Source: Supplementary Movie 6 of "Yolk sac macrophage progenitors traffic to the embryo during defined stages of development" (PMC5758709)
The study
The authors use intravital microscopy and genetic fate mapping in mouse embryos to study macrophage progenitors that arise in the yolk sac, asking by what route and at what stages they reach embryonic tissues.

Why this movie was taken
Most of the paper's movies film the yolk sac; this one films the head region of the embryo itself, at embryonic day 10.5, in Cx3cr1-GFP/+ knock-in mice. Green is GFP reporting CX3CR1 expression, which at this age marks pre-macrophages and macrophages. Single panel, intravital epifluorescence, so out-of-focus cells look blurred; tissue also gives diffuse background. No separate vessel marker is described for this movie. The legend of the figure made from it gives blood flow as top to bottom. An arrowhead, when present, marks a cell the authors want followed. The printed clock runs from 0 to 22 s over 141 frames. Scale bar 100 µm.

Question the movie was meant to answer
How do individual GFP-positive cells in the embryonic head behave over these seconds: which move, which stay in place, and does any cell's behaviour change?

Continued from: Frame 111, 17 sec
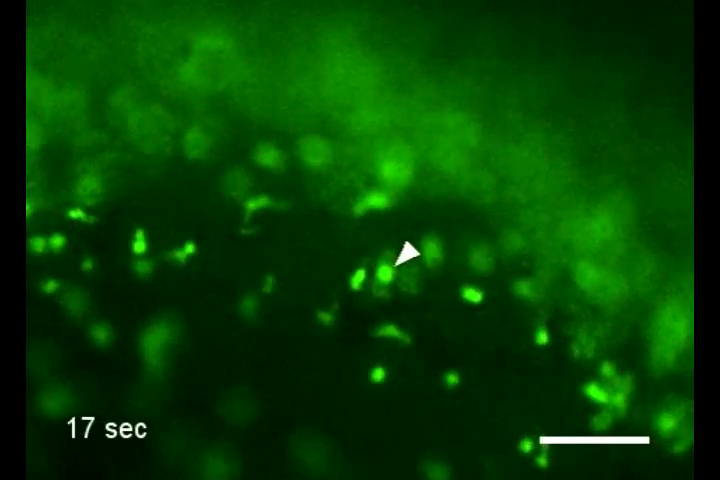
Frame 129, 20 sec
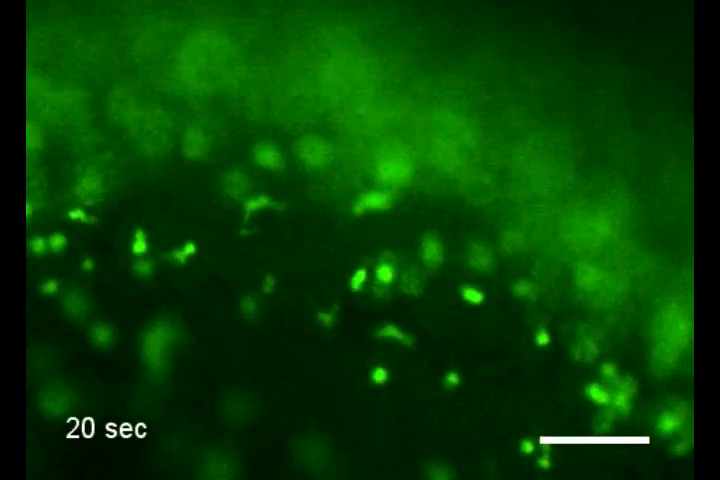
The marked CX3CR1-expressing cell stays arrested: for roughly another three seconds it makes no measurable advance, and its distance from the anchored short elongated cell remains about 25 µm. Its stop has now lasted about six seconds, far longer than any pause between image updates, so firm adhesion to endothelium becomes more convincing than intermittent gripping. It remains compact and equally sharp, with no spreading, extensions or change of depth. In adult vessels, leukocytes usually take minutes to flatten and cross the wall, so this does not argue against adhesion. No free-flowing cell passes, however, and stalled flow or lodging in a narrow vessel is still not excluded.

The lower anchored cells keep rocking by 1–2 µm for most of this time, so the tissue is still being pulsed while the marked cell holds its place. The faint thin extension on the small anchored cell near the dense cluster and the mottled look of the pale cell beside it vary no more than they have throughout, which gives no sign of a moving macrophage process. The other anchored cells hold their places.

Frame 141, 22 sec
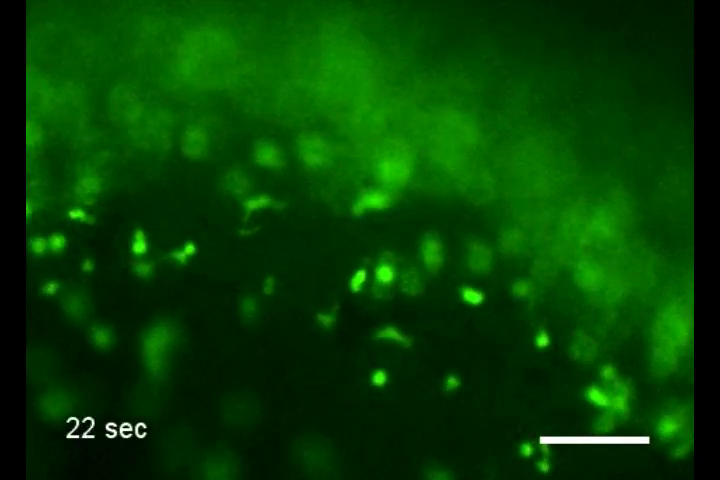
The marked CX3CR1-expressing cell remains arrested to the end of the movie, now for about eight seconds. It stays about 25 µm from the anchored short elongated cell, still compact and without extensions. The lower anchored cells shift together by about 2 µm, a small tissue movement rather than migration, and no cell visibly starts or stops moving. Their rocking has faded, but it also faded around 6–7 seconds while cells were still flowing, so this does not show that circulation has stopped.

Over the 22 seconds, most cells hold their places, a few travel with the blood past anchored neighbours without being captured, and one goes from fast transit through two slow phases to a stop. That sequence fits a blood-borne pre-macrophage gripping endothelium repeatedly and then adhering firmly, probably an early step in colonising the head. The movie does not show it spreading or leaving the vessel. Because the vessels are unmarked and no free-flowing cell passes after the stop, stalled flow or lodging in a narrow vessel is still possible. The other stationary cells may be adherent or already resident in tissue.

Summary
Pre-macrophages made in the yolk sac are known to travel in blood and seed embryonic tissues; without circulation they remain in the yolk sac (PMC7820365). To stay in the head, they must resist flow, hold endothelium and cross it. Most CX3CR1-expressing cells here kept their places for all 22 s, as adherent or resident cells would. Three rounded cells travelled through, mostly at about 70–100 µm/s and all within the first 11 s, without being held by the stationary cells they passed. The marked cell entered from above at about 4 s, far out of focus and near 100 µm/s. It crept at roughly 15 µm/s around 6–8 s, then sped up to 60–80 µm/s at 9–11 s, passing two anchored cells. It braked again from about 11.5 s, fell to about 2 µm/s by 14 s, and made no net advance from about 14.5 s to the end. Repeated weak gripping of endothelium followed by firm adhesion is the leading explanation. The cell stayed compact, and neither spreading nor exit from the vessel was seen.

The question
Most GFP-positive cells stay in place, a few travel with the blood, and one clearly changes from moving to stationary. The movie answers the behavioural question clearly for that cell: the 6 and 10 s frames show it at widely separated places, and the 15 and 22 s frames show it at one spot beside the short elongated cell. It answers only partly why the cell stops. Vessels are unmarked, and no other cell travels anywhere in view after about 11 s, so stalled flow or lodging could mimic adhesion. The lower tissue keeps rocking by 1–2 µm for several seconds after the stop; if the heartbeat drives this, a general stop of circulation is unlikely, though a local one is not. No stationary cell visibly starts moving, but 22 s is too short to detect slow crawling.

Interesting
First, the marked cell slowed, sped up and slowed again before stopping. This could mean reversible capture precedes firm adhesion, and the authors describe temporary re-adhesion in a yolk sac movie. However, another cell slowed to about 17 µm/s near 5 s and then went on, so slowing does not by itself predict arrest. I am confident of the sequence, less so of the mechanism; vessel labelling, flow tracers and selectin or integrin blockade would test it.

Second, two cells followed almost the same route, about 8 s apart, and disappeared over the same blurred cell. They probably shared one perfused vessel that turns out of focus there. The marked cell stopped elsewhere, over pale cells and about 25 µm from an anchored cell, after passing others freely. That site might have adhesive endothelium or macrophages that help recruitment, but one arrest could be chance. Mapping many arrests against adhesion molecules, with and without resident macrophages, would test this.

Third, stationary cells range from round to elongated and branched, and some are clustered. They could represent successive stages from arrest to tissue residence. The shapes are clear where cells are in focus, but the order is a guess. Following photoconverted arrested cells for hours with labelled endothelium would show whether they spread, cross the wall and branch, or detach.

